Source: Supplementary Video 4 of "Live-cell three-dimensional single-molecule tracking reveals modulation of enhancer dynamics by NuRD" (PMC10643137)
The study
The authors follow single molecules of the NuRD chromatin-remodelling complex in the nuclei of living mouse embryonic stem cells, and develop a way to divide their tracks into segments by type of motion.

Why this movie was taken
It is an example of the raw data with tracks, cropped to one cell from a larger field. CHD4, the NuRD remodeller, carries a HaloTag labelled sparsely with the dye JF549 (shown in grey). Genotype is not stated for this file; probably cells with normal MBD3. The double-helix microscope records each fluorophore as two puncta: their midpoint gives x,y and the angle between them gives depth, over a slice about 4 µm thick. Coloured lines are tracks computed from the localisations, a different colour for each trajectory. Yellow circles are not explained; they probably mark current localisations. Single panel, 20 ms exposures, 100 frames, printed clock 0.00 to 1.98 s. Scale bar 2 µm.

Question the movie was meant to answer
How do individual CHD4 molecules move in this cell over about two seconds?

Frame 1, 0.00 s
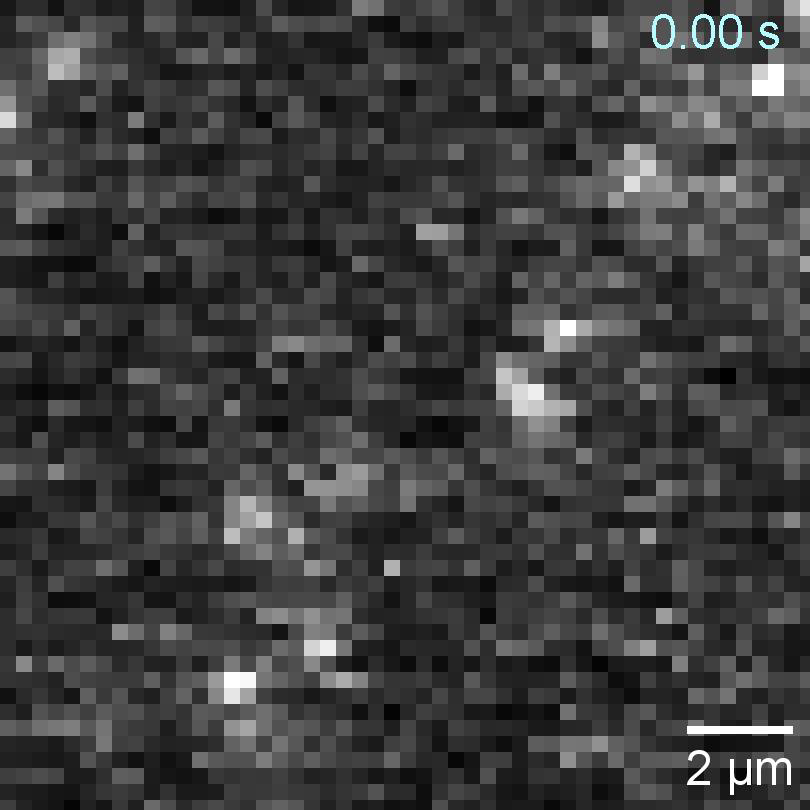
CHD4 is the ATP-driven motor of NuRD, sliding nucleosomes and so altering transcription-factor access at enhancers and promoters. From other work, MBD3 and GATAD2 join it to the deacetylase half of the complex, which carries HDAC1/2, MTA and RBBP proteins. In a living embryonic stem cell nucleus, CHD4 is expected to alternate between diffusing through the nucleoplasm in search of sites and binding chromatin. A bound molecule is not motionless, because it moves with its chromatin fibre, which jiggles within a confined region. The experiment asks how molecules divide their time among these states, and whether chromatin-bound motion itself varies.

At this moment only a handful of the nucleus's CHD4 molecules are detectable, because HaloTag labelling is sparse; the dark areas between them do not mean CHD4 is absent. Two bright puncta about 1.4 µm apart, right of centre, are probably the two lobes of one molecule, and another pair at lower left may be a second. Their compactness suggests little movement during the 20 ms exposure, while fainter, diffuse patches could be faster or out-of-focus molecules, or background. No track has been drawn, so one frame cannot separate bound from diffusing CHD4, and the nuclear edge is not resolved.

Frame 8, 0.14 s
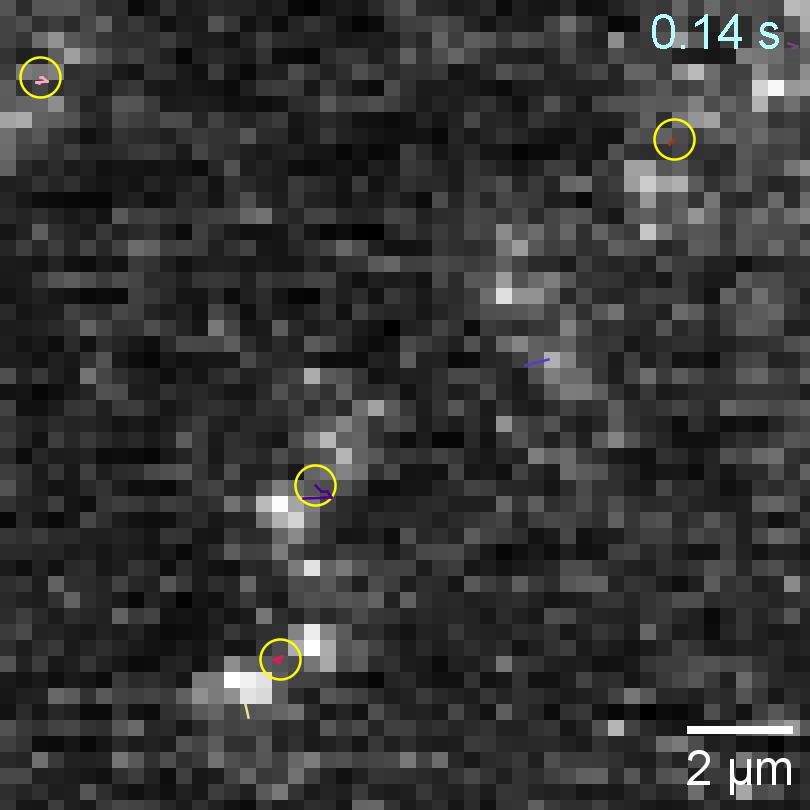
Individual CHD4 molecules already move differently. The lower-left molecule stays within roughly 0.2 µm from 0.02 to 0.14 s, and one at upper right shifts even less from 0.06 s onward. In earlier work CHD4 in embryonic stem cells split into a histone-like bound class and a mobile class of about 0.65 µm²/s (PMC4942838); the mobile class should spread about 0.5 µm in this time, so both molecules are probably bound and moving with their chromatin, although such short tracks cannot prove it. A third molecule, at the far upper-left edge, is also found repeatedly within about 0.2 µm. The molecule left of centre takes one step of about 0.5 µm, then several much smaller ones. This could be diffusing CHD4 engaging chromatin, but one long step could also be a localisation error from dim lobes.

Right of centre, a molecule moves about 0.45 µm between 0.02 and 0.04 s and its track then stops growing. Paired puncta of similar total brightness persist there, so CHD4 has most likely stayed and been missed, rather than left or bleached. Their midpoint wanders, which weakens my earlier inference of little movement. The circles sit between paired lobes and come and go with detections, supporting their reading as current localisations.

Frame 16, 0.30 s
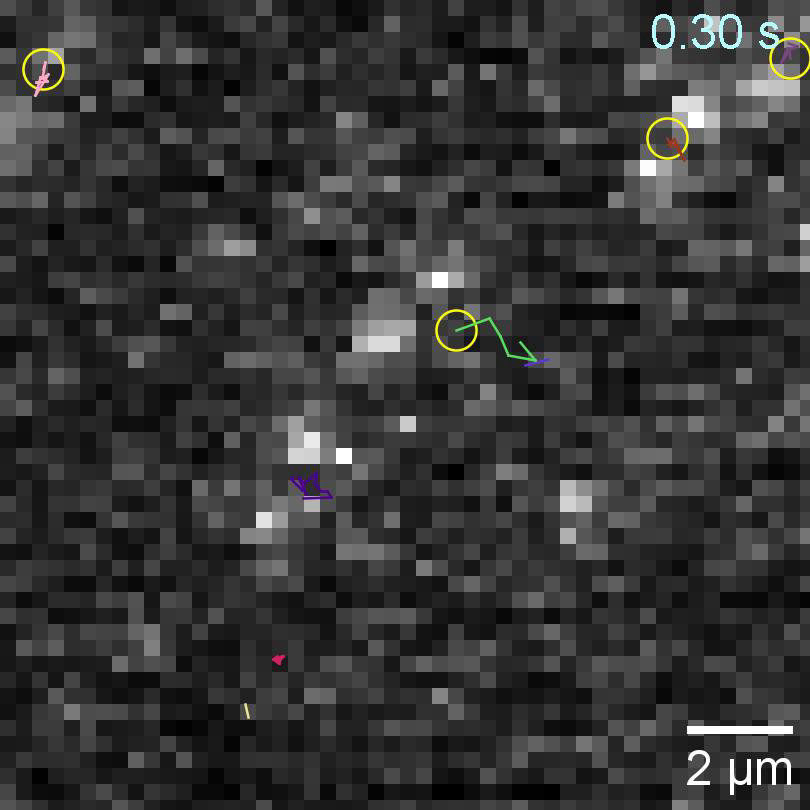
CHD4 molecules now separate more clearly into roaming and confined ones. Right of centre, a molecule newly tracked from 0.20 s takes successive steps of roughly 0.4 to 0.7 µm and ends about 1.2 µm from where it began, as expected for CHD4 diffusing through nucleoplasm. Its lobes at 0.30 s already lie nearly 1 µm beyond the circle, so the overlay trails the image by about one frame. Its light never disappeared from this neighbourhood after the two-point track ended, so it is most likely the same molecule re-detected: it lingered within about 1 µm for the first 0.2 s and then set off. Loss of a loose hold on chromatin would explain that, but so would chance in a diffusing path.

The molecule left of centre instead doubles back within about 0.8 µm, and its lobes remain there at 0.30 s, so it is probably chromatin-associated, though localisation error enlarges the track. The one at the far upper-left edge is still found near its first site. The lower-left molecule kept within about 0.2 µm, which strengthens the bound reading, then its light fell to background between 0.26 and 0.30 s. So abrupt a loss fits bleaching or blinking, but rapid unbinding or a move out of the slice is also possible.

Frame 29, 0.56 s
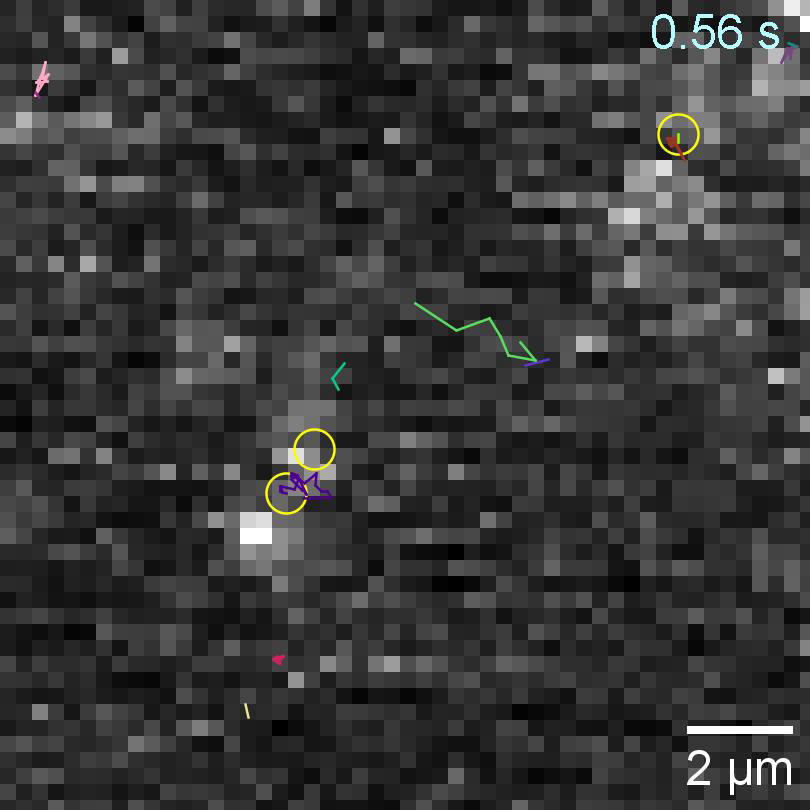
The roaming CHD4 molecule kept travelling: by 0.34 s its track had gained a step of about 0.9 µm, far more than chromatin-bound molecules here move per frame, which strengthens the reading of nucleoplasmic diffusion. That track then ended. A three-point track began at 0.38 s roughly 1.8 µm farther on, with steps of only about 0.25 to 0.35 µm. A faint pair of puncta lies between them at 0.34 s, so this may be the same molecule slowing as it nears the one left of centre, but the tracker did not link them.

The molecule left of centre is still present at 0.56 s, within about 1 µm of its start, so chromatin association remains likely. Its recent shift of about 0.4 µm is probably brief looser motion or localisation error. A detection now lies about 1 µm away, either a second molecule or mispaired lobes.

At upper right, CHD4 is re-detected within about 0.2 µm of the earlier track after a gap. A bound molecule that was missed or blinked fits best, although replacement at that site is possible. At the far upper-left edge, CHD4 is last found at 0.50 s, still within about 0.7 µm of all its earlier positions, while its light has been fading since about 0.36 s. Track length therefore underestimates residence.

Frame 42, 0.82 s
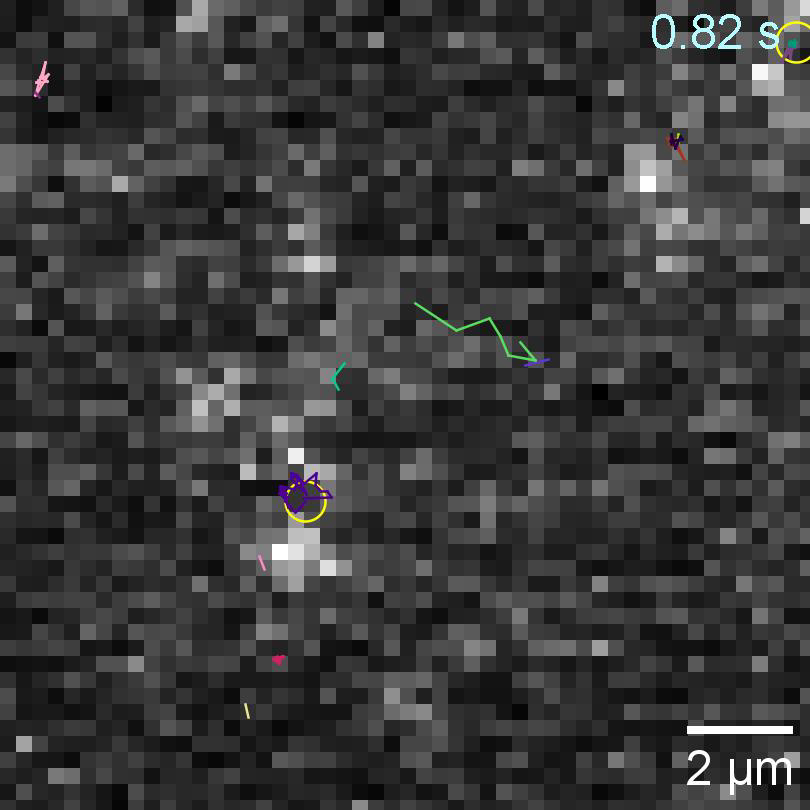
The long-lived CHD4 molecule left of centre is probably still bound, but how tightly it is held seems to vary. Before 0.44 s it wandered over about 0.9 µm; from 0.56 to 0.74 s its positions stay within about 0.35 µm. By 0.78 s it shifts again by about 0.4 µm and remains there to 0.82 s, still inside the roughly 1 µm area already explored. Chromatin itself is unlikely to move so far so fast: in this study's own enhancer movie a labelled locus covers only about 0.6 µm in 100 s. Brief loosening or release and rebinding, or localisation error, fits better. Its lobes are now closer to vertical, which may mean a change in depth, or one noisy image.

Extra detections beside it, including a two-point track at its lower lobe, are probably mispaired lobes, though a second molecule cannot be excluded.

At upper right, CHD4 is detected repeatedly within about 0.25 µm, which strengthens the bound reading; it has no circle at 0.82 s, but one lobe persists. Near the corner another molecule stays confined in the same way. No new roaming track appears, but fast molecules are easily missed.

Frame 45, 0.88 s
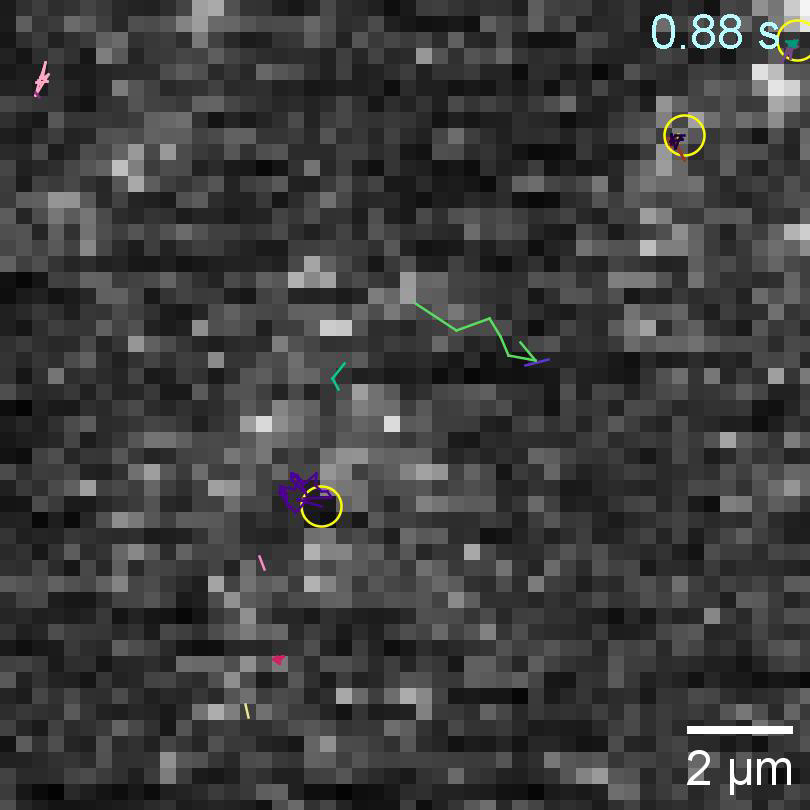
The chromatin-like behaviour of CHD4 continues: three molecules remain in their own small neighbourhoods, and no new roaming track appears. At upper right, CHD4 is detected again from 0.84 s and drifts only about 0.3 µm by 0.88 s. Its return at the same site suggests that the blank at 0.82 s was a missed detection rather than release, and that it is riding a jiggling chromatin fibre. The molecule near the corner barely shifts.

Left of centre, CHD4 is less steady. It moves about 0.2 µm by 0.84 s, goes undetected at 0.86 s, then reappears nearly 0.5 µm away, close to the edge of its earlier range. That is too far for a chromatin fibre to travel in 40 ms, so either it was briefly released and recaptured, or the position is wrong. Its lobes dimmed at 0.84 s, partly recovered, and are faint again at 0.88 s, so poor localisation could explain much of this step. Blinking, a change in depth or faster motion could cause the dimming; bleaching alone would not explain the recovery.

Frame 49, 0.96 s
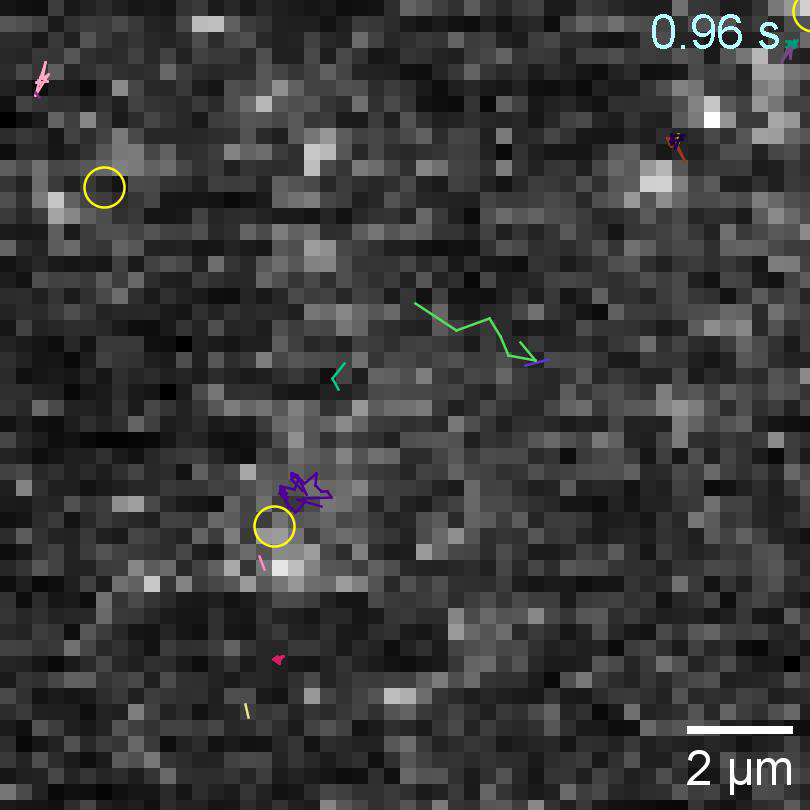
The bound-like population of CHD4 persists, although most of its molecules drop out of detection for part of this interval. At upper right, CHD4 has no circle after 0.88 s, yet by 0.96 s two bright lobes straddle its old site. With the overlay about one frame late, this fits a molecule held on chromatin through a dim spell, although replacement is possible.

Left of centre, CHD4 goes undetected from 0.90 to 0.94 s. The 0.96 s detection matches the midpoint of two puncta at 0.94 s, nearly 1 µm from the 0.88 s position and just outside the earlier range. It is not joined to the old track. Release and rebinding is now more plausible, but mispaired lobes or a second molecule could explain it equally well.

A new detection at upper left has puncta nearby from 0.90 s, so this CHD4 was probably present but too dim to localise. One point cannot reveal its motion. The corner detection jumps about 0.6 µm, but the cropped edge makes it unreliable.

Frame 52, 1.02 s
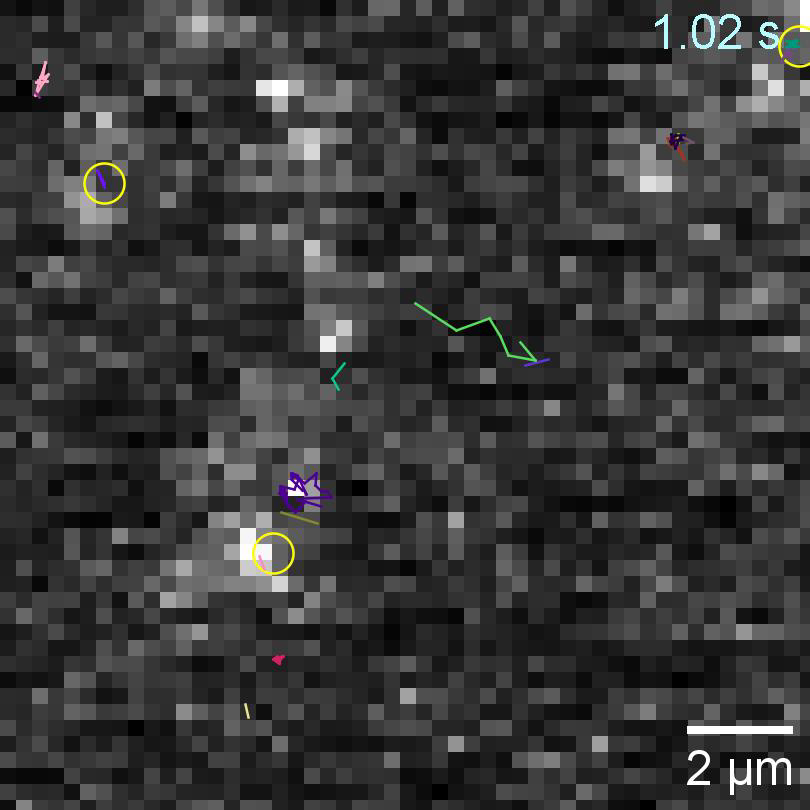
CHD4 at upper right is probably still on its chromatin site: after the dim spell it is re-detected at 0.98 and 1.00 s within about 0.35 µm of its earlier cluster. This supports a missed detection rather than release, although replacement remains possible. It has no circle at 1.02 s, but a punctum persists nearby. The upper-left CHD4 now has a short track: it shifts about 0.3 µm by 1.00 s, then nearly returns, as expected for a molecule tethered to jiggling chromatin, though three detections are few. The corner detections return near their earlier cluster, so the previous jump was probably a localisation error.

Left of centre, detections scatter by 0.8 to 1 µm, steps as long as the roaming molecule's. Yet bright puncta stay in the area, and the 1.02 s circle lies almost on one rather than between two. Mispaired lobes, perhaps from two neighbouring molecules, now seem likelier than release and rebinding.

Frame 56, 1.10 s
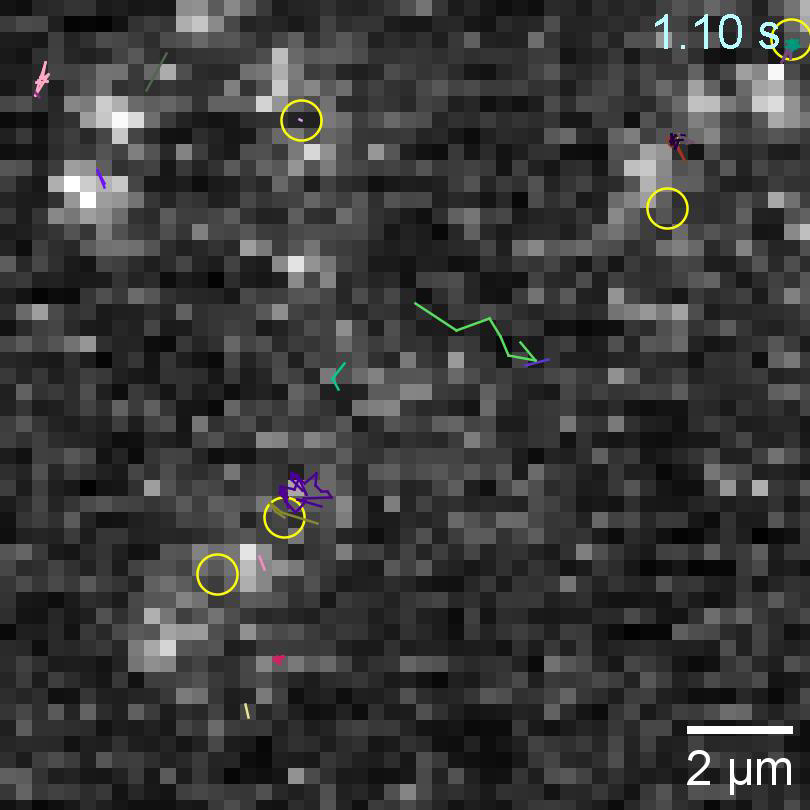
A further CHD4 molecule now looks chromatin-bound: at upper centre, detections at 1.06 and 1.10 s nearly coincide across one missed frame. Light at this site rose from background within about one frame near 0.96 s and has persisted, so CHD4 came into view abruptly and was then missed by the detector for about 0.1 s. It may have arrived and bound, or an already bound dye may have switched on. At upper left, CHD4 has no circle at its earlier site after 1.02 s, yet two bright lobes flank it by 1.10 s, suggesting continued residence.

Left of centre, the scatter settles: detections from 1.04 to 1.10 s stay within about 0.4 µm, as expected for confined CHD4. A second detection about 1.7 µm away matches a pair of lobes at 1.08 s, supporting two neighbouring molecules. However, both detections may use the same bright punctum, so one could be false.

At upper right, CHD4 hardly moves from 1.06 to 1.08 s, then the detection jumps about 1.3 µm. The lower lobe stays put and the track is not extended, so mispairing is likelier than release.

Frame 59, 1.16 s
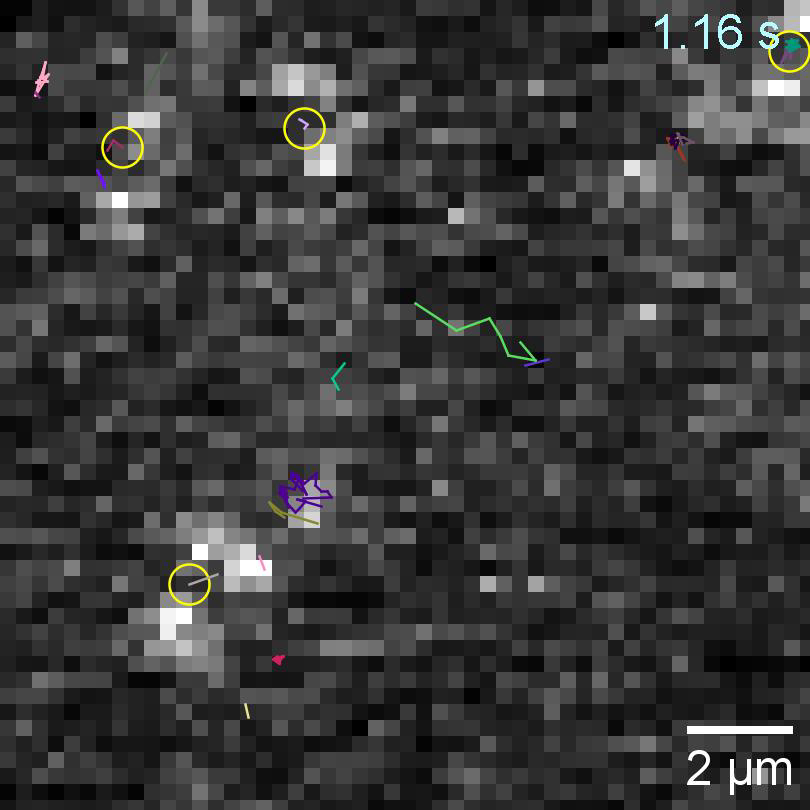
Confined, bound-like motion accounts for the upper-right and upper-centre CHD4 molecules, but not clearly for the others. At upper right, detections at 1.12 and 1.14 s return within about 0.2 µm of the old site, so the 1.10 s jump was almost certainly mispaired lobes. The molecule has no circle again at 1.16 s. At upper centre, CHD4 stays within about 0.2 µm through 1.16 s, with clear paired lobes, strengthening the chromatin-bound reading.

At upper left, CHD4 forms a new track with steps of about 0.2 µm, yet sits 0.5 to 0.7 µm from its position 0.1 s earlier. Chromatin would not carry it that far so quickly, whereas CHD4 diffusing at the 0.65 µm²/s reported for its mobile class (PMC4942838) would cover about 0.5 µm. Slow diffusion, or release and rebinding nearby, is therefore likelier, and its lobes' rotation hints at a depth change. A different molecule is also possible.

Left of centre, the original CHD4 goes undetected. Its neighbour shifts about 0.55 µm over 0.06 s, but the upper puncta now form two spots, so changed lobe pairing or overlapping molecules could explain this without diffusion.

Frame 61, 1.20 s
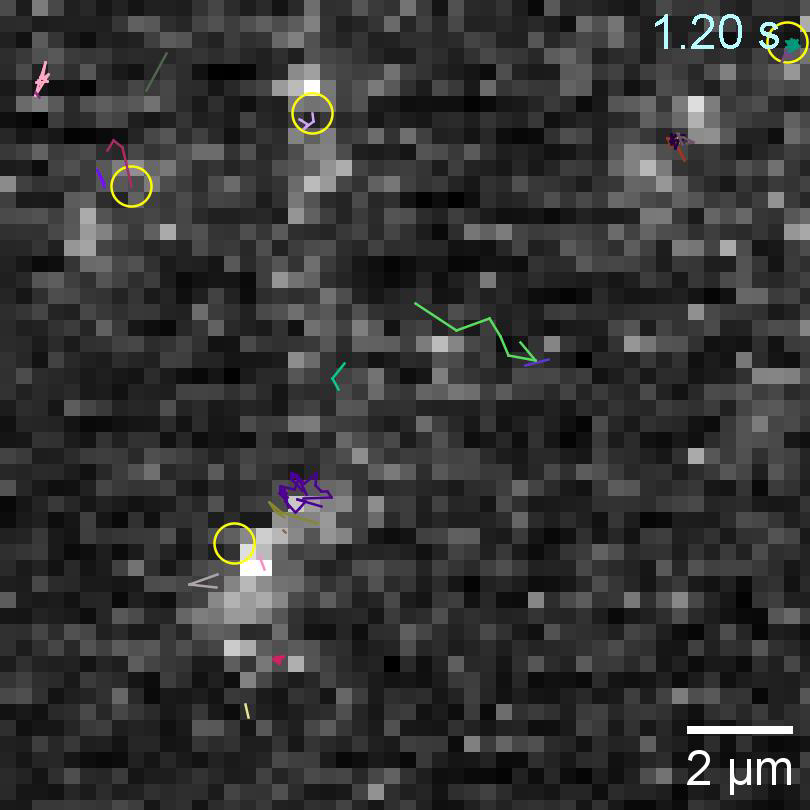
CHD4 at upper left may be loosening its hold on chromatin: its track gains a step of about 0.75 µm across one missed detection, well beyond its earlier steps of about 0.2 µm. Its lobes spread and dim by 1.18 s, and only faint puncta remain at 1.20 s. Release into the nucleoplasm would do this, but so would a change in depth or poor localisation, and one step cannot decide.

At upper centre, CHD4 shifts only about 0.3 µm, as expected for a molecule riding a chromatin fibre. At upper right it has no circle, yet two lobes again straddle its old site by 1.20 s, supporting continued binding through missed detections.

Left of centre, the neighbour's displacement reverses: by 1.18 s it is within about 0.25 µm of its track's start, which weakens the case for diffusion. The new 1.20 s detection lies between the two upper spots seen at 1.18 s, so it is probably mispaired lobes. No roaming track appears.

